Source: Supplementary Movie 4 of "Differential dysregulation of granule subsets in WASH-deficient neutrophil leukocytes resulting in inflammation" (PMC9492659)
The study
The authors study how WASH, a protein that promotes actin filament nucleation through the Arp2/3 complex, relates to actin, granule traffic and secretion in neutrophils. They compare neutrophils from wild-type mice with neutrophils from mice lacking WASH in blood-forming cells (Wash-cKO).

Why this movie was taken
It is the Wash-cKO half of a pair; Supplementary Movie 3 is the wild-type counterpart. A living mouse bone-marrow neutrophil, nucleofected with YFP-actin (shown in green; brighter means more labelled actin near the glass), sits on a glass-bottom dish. It is filmed by TIRF microscopy, which lights only a thin layer next to the coverslip (about 100 nm in the paper's TIRF mode), so the view is of the cell's underside. No stimulus is stated for this movie. Single panel; printed clock 00:00 to 01:00 (min:s), about one frame per second, 300 ms exposure. Scale bar 5 µm.

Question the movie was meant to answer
How is actin distributed at the glass-facing surface of a neutrophil without WASH, and what, if anything, do the actin and the cell edge do over one minute?

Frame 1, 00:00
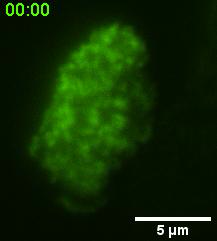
This neutrophil, lacking WASH, has spread on glass and still holds a substantial actin layer at its underside. Beneath the membrane, the cortex is a thin actin meshwork that is constantly rebuilt. In melanoma and HeLa cells, the formin mDia1 and Arp2/3 nucleate most of it (PMC4110400), while cofilin and myosin II help sever and contract filaments. In neutrophils, the WAVE complex supports Arp2/3-driven assembly at advancing edges (PMC11254771); WASH is known mainly from endosomes and other vesicles. Cortical actin is therefore expected to survive without WASH, but its organisation, and the access granules have to the membrane, could change. The movie tests whether this basal layer and the cell edge remodel over a minute.

At this moment the actin is uneven. YFP-actin forms micrometre-scale patches and short, merging ridges around dimmer pockets, and it is denser toward one end and along one flank of the roughly 12 µm elongated footprint. The opposite flank is faint, either because it has less actin or because the membrane there sits farther from the glass. At the dimmer end, a thin arc of actin lies beyond a dark gap, probably the rim of a thin protrusion or of a retracting margin; one frame cannot say which. YFP-actin also includes unpolymerised monomer, so the patches are probably filament-rich, not proven to be. Any effect of losing WASH needs the wild-type movie for comparison.

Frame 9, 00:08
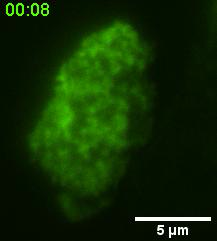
The neutrophil is spreading slightly at several places at once, so without WASH it keeps a dynamic margin. At the dimmer end, the thin arc moved outward by about 0.6 µm, mostly in the second half of the interval, and broadened into a faint, pointed lobe with a dark gap still behind it. A thin veil also extended from this rim along the margin toward the faint flank, and the tip of the dense end edged out by about 0.3 µm. The footprint grew by roughly 8% and total YFP-actin signal rose by a similar amount, the opposite of what bleaching would do. That favours a protruding rim over the retracting margin I left open earlier. Arp2/3-driven assembly probably pushes the membrane, although membrane settling onto the glass could raise both area and signal.

Behind the margin, actin already dense on the dense flank condensed into a compact patch about 1 µm wide by roughly 4 s and kept brightening, while separate spots near the faint flank merged into a more continuous ridge. Filament turnover, with some myosin pulling, would explain such rearrangement, but the patch could also be cortex pressed closer to the glass. The dense-to-faint asymmetry persists and the cell has not moved as a whole.

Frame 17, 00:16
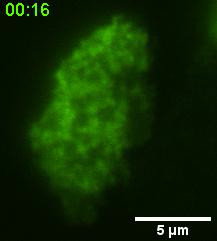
The cell is spreading mainly where it holds dense basal actin, while the protrusion at the dimmer end stalls. At the dense end, the corner facing the faint flank advanced by about 0.6 µm and filled with actin, mostly by 13 s, then eased back slightly; a short spike appeared at the tip from about 11 s. Local filament assembly, probably through Arp2/3 activated by something other than WASH, would explain this, though membrane settling onto the glass could add to it. The footprint was largest near 14 s, about a tenth above its starting area, and had begun to shrink by 16 s.

At the opposite end, the actin rim faded and its dark gap filled in, leaving a dim, narrower lobe that scarcely advanced. Its filaments probably disassembled, or the margin lifted.

The compact flank patch peaked near 10 s, narrowed into a streak by about 12 s and then lost roughly 15% of its brightness relative to the rest of the underside. It stayed in place as one of the brightest sites, so actin there waxed and waned without dispersing. Ridges now outline central pockets more clearly; whether organelles or granules occupy those pockets is unknown.

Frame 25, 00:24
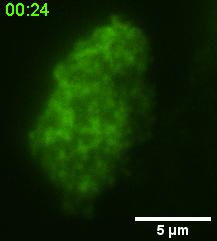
The neutrophil is now extending slightly along its dense flank, while the protrusion at the dimmer end has begun to withdraw, so protrusive activity keeps changing place without carrying the cell away. Along the flank near the dense end, the margin edged out by only about 0.2 µm and a small rounded bulge formed by about 20 s. From about 21 s, a beaded band of actin just behind this margin sharpened into a narrow ridge about 2 µm long, leaving a dimmer rim outside it. The ridge may be filaments bundled or pulled together by myosin behind new, sparser network, or a membrane fold pressed closer to the glass.

The dim lobe shortened by about 0.4 µm, mostly after 21 s, as expected if its assembly has stopped, although lifting from the glass would look similar. The dense end stopped advancing and its corner rounded, while its spike remained.

Farther along the dense flank, the compact patch brightened again, by less than a tenth, with its maximum near 22 s. It had never dispersed, so this site seems to hold actin continuously at a fluctuating level.

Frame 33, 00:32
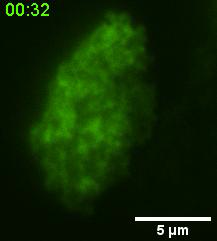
The neutrophil has abandoned the extension along its dense flank and is protruding again at the tip of its dense end, so its active edge site has moved within seconds. The narrow actin ridge behind the flank margin faded by about 28 s, so it was a continuous line for only several seconds. The margin outside it then drew in by roughly 0.2 to 0.25 µm, and the rounded bulge flattened after 29 s. Disassembly of the ridge and its sparse outer network, perhaps with cortical tension straightening the edge, would explain this, though membrane lifting from the glass could contribute.

At the tip, the thin spike widened from about 27 s into a blunt lobe 1.5 µm across, advancing about 0.3 µm. A notch and second short projection appeared beside it. Widening fits branched assembly spreading sideways, probably through Arp2/3 activated without WASH.

Central actin spots gathered into a broader cluster beside a darker pocket, while the dim lobe at the opposite end shortened only slightly.

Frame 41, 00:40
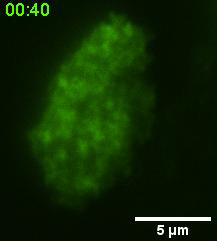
The neutrophil is now mainly reorganising actin within its underside, while protrusion at the dense end stops and starts to reverse. The broad central cluster I described last time thinned from about 35 s and broke into separate spots roughly half a micrometre wide. A wider patch on the dense flank also dimmed, leaving its compact spot near the margin, and two small spots toward the dimmer end, both already present, stood out more clearly by about 37 to 40 s. Clustering is therefore reversible over several seconds, while some sites keep their place. Uneven disassembly, with assembly continuing at a few sites, probably explains this; the spots could be adhesion-related or vesicle-associated actin, but neither is labelled, and small changes in membrane height could contribute.

At the dense end, the blunt lobe narrowed and its tip drew back by 0.1 to 0.2 µm. The short projection beside it withdrew by about 0.3 µm, so the notch between them flattened mostly because its sides retreated, with only slight filling of its floor. Actin meanwhile gathered into two spots just behind the margin by 39 s. The dim opposite lobe lost its tip, continuing its slow withdrawal. The faint flank remains faint.

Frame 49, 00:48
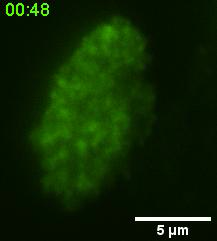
The neutrophil's basal actin is becoming more even through its middle while the dense end draws back slightly, so the cortex keeps turning over without a lasting front. The central pocket became shallower, though it stayed dimmer than its surroundings, and a small spot beside it lasted until about 45 s, then faded by 48 s. New filaments, or cortex settling closer to the glass, could make the pocket shallower; a large organelle fixed there and holding actin away would not by itself explain the change.

On the dense flank, the compact spot near the margin spread inward into a short streak from about 45 s, while another spot toward the dimmer end held its place throughout. Actin foci therefore differ in lifetime, perhaps because some are anchored by adhesions, which are unlabelled.

The lobe at the dense end shrank to a thin spike that was lost after about 46 s, and the end rounded and withdrew about 0.25 µm. One of its two spots faded while the other strengthened. At the dimmer end, the lobe narrowed to a point and re-extended by about 0.2 µm, as the neighbouring dense-flank corner advanced by roughly 0.3 µm, probably through local assembly. Withdrawal there has therefore paused.

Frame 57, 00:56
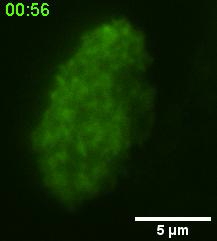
The neutrophil's underside keeps exchanging actin foci while its margin smooths and draws in slightly, with no lasting front. Near the dense end, a focus at the dense-flank margin sharpened by about 51 s, then stretched and thinned into a faint, narrow streak by 56 s. A central spot dispersed after about 53 s, while a patch on the middle of the dense flank strengthened at about the same time. Local disassembly returning monomer for assembly elsewhere would explain this exchange, although small changes in membrane height could mimic it.

The spot toward the dimmer end again stayed in place but elongated, as an anchored focus under tension might; neither adhesions nor myosin is labelled.

The dimmer end lost its stepped corner as the notch beside its pointed lobe filled, leaving a smooth taper whose tip scarcely moved. The flank margin below the dense end became slightly concave. Local assembly and cortical tension probably both contribute. The cell has barely changed position, so its continuing actin turnover is not producing net migration.

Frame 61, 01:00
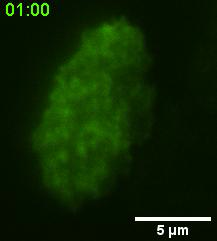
The neutrophil ends the minute still turning over basal actin without a directed front. On the dense flank, the narrow streak at the margin faded by the last frame, while a small focus just inside it became more distinct from about 57 s. Toward the dimmer end, the long-lived spot held its place but shortened from a streak into a compact focus by the last frame. My suggestion that it was an anchored focus under tension is therefore weaker; reversible assembly and disassembly at a fixed site fits equally well. On the opposite flank nearby, a small, thin fringe of actin became distinct at the margin at about 59 s, perhaps a thin new protrusion or membrane settling onto the glass. The rest of the outline barely changed.

Over the minute, this cell without WASH kept a patchy cortex, changed individual foci within seconds and moved its margin by fractions of a micrometre. Much of the pattern nevertheless outlasted those changes: the fine actin texture still partly matched itself 40 s later. The two ends became more alike as the dense end lost signal and the dimmer end did not, while the faint flank stayed faint. WASH is thus not required for this basic activity; whether its absence changes actin amount, pattern or pace needs comparison with wild-type cells.

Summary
Cortical actin is constantly rebuilt: in other cells the formin mDia1 and Arp2/3 nucleate most of it (PMC4110400), while cofilin and myosin II sever, disassemble and contract filaments. This cell, lacking WASH, kept a patchy actin layer on the glass, denser along one flank and dim along the other. From 00:00 to 00:08, the dimmer end pushed out a lobe by about 0.6 µm while the dense end edged out by about 0.3 µm. By 00:16 the lobe had stalled and the dense end had spread further; the footprint peaked about a tenth above its starting area near 14 s. A slight extension then occurred along the dense flank (00:24) and another at the dense end's tip (00:32). These protrusions were short-lived, and the lobe at the dimmer end withdrew until about 00:37, then changed little. Meanwhile, foci and ridges formed, split and faded over seconds on a pattern that partly persisted. The dense end lost more signal than the dimmer end, so the two ends became more alike, and the cell barely moved. WAVE-activated Arp2/3 probably drove the protrusions, but no regulator was labelled. Total signal rose by about 10% in the first 10 s, as the cell spread or settled, then fell to about 80% of its start. Photobleaching probably explains much of that fall, so it does not demonstrate filament loss.

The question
Partly answered. Without WASH, actin forms micrometre-scale patches and short ridges around dimmer pockets, with a persistently faint flank (00:00, 00:32, 01:00). Individual foci change within seconds, but fine texture still correlates at about 0.8 after 8 s and 0.5 after 40 s. The edge advances and retracts by fractions of a micrometre at changing sites (compare 00:00, 00:16, 00:32 and 00:48), and the footprint stays about 12 µm long, without net migration. WASH is thus not required for this basal activity. The single wild-type cell of the companion movie changed its outline far more, with a broad thin lobe after about 17 s, and its texture changed faster (about 0.3 after 8 s). That cell was changing shape and differed in signal and noise, so one pair of cells cannot assign the difference to WASH; many cells at matched expression are needed. TIRF also cannot separate actin gain from membrane approaching the glass.

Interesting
1. Protrusion shifted between ends, but with overlap: both ends advanced between about 4 and 8 s before the dimmer end stalled. In neutrophils, protrusion raises membrane tension, which inhibits assembly elsewhere (PMC4900667), and that might explain the shift. Confidence is low, from one partial handover. Imaging a WAVE or Rac-activity reporter, then locally activating Rac, would test this.

2. One actin focus toward the dimmer end is found near the same place in almost every frame, and a second nearby from the first second. Many other sites in this cell also kept their place, so the focus is not unique. Persistent sites may be adhesion-linked. Confidence is high for the location, low for the cause. Co-imaging integrin or talin and blocking β2 integrins would test it.

3. The faint flank stayed dim throughout, at roughly a quarter to a third of the signal beneath the middle of the cell, with its boundary beside the dense region largely preserved. It could be a raised membrane or a stable low-actin domain. Confidence in its persistence is high, in its cause low. A membrane dye with TIRF or interference reflection would distinguish these.

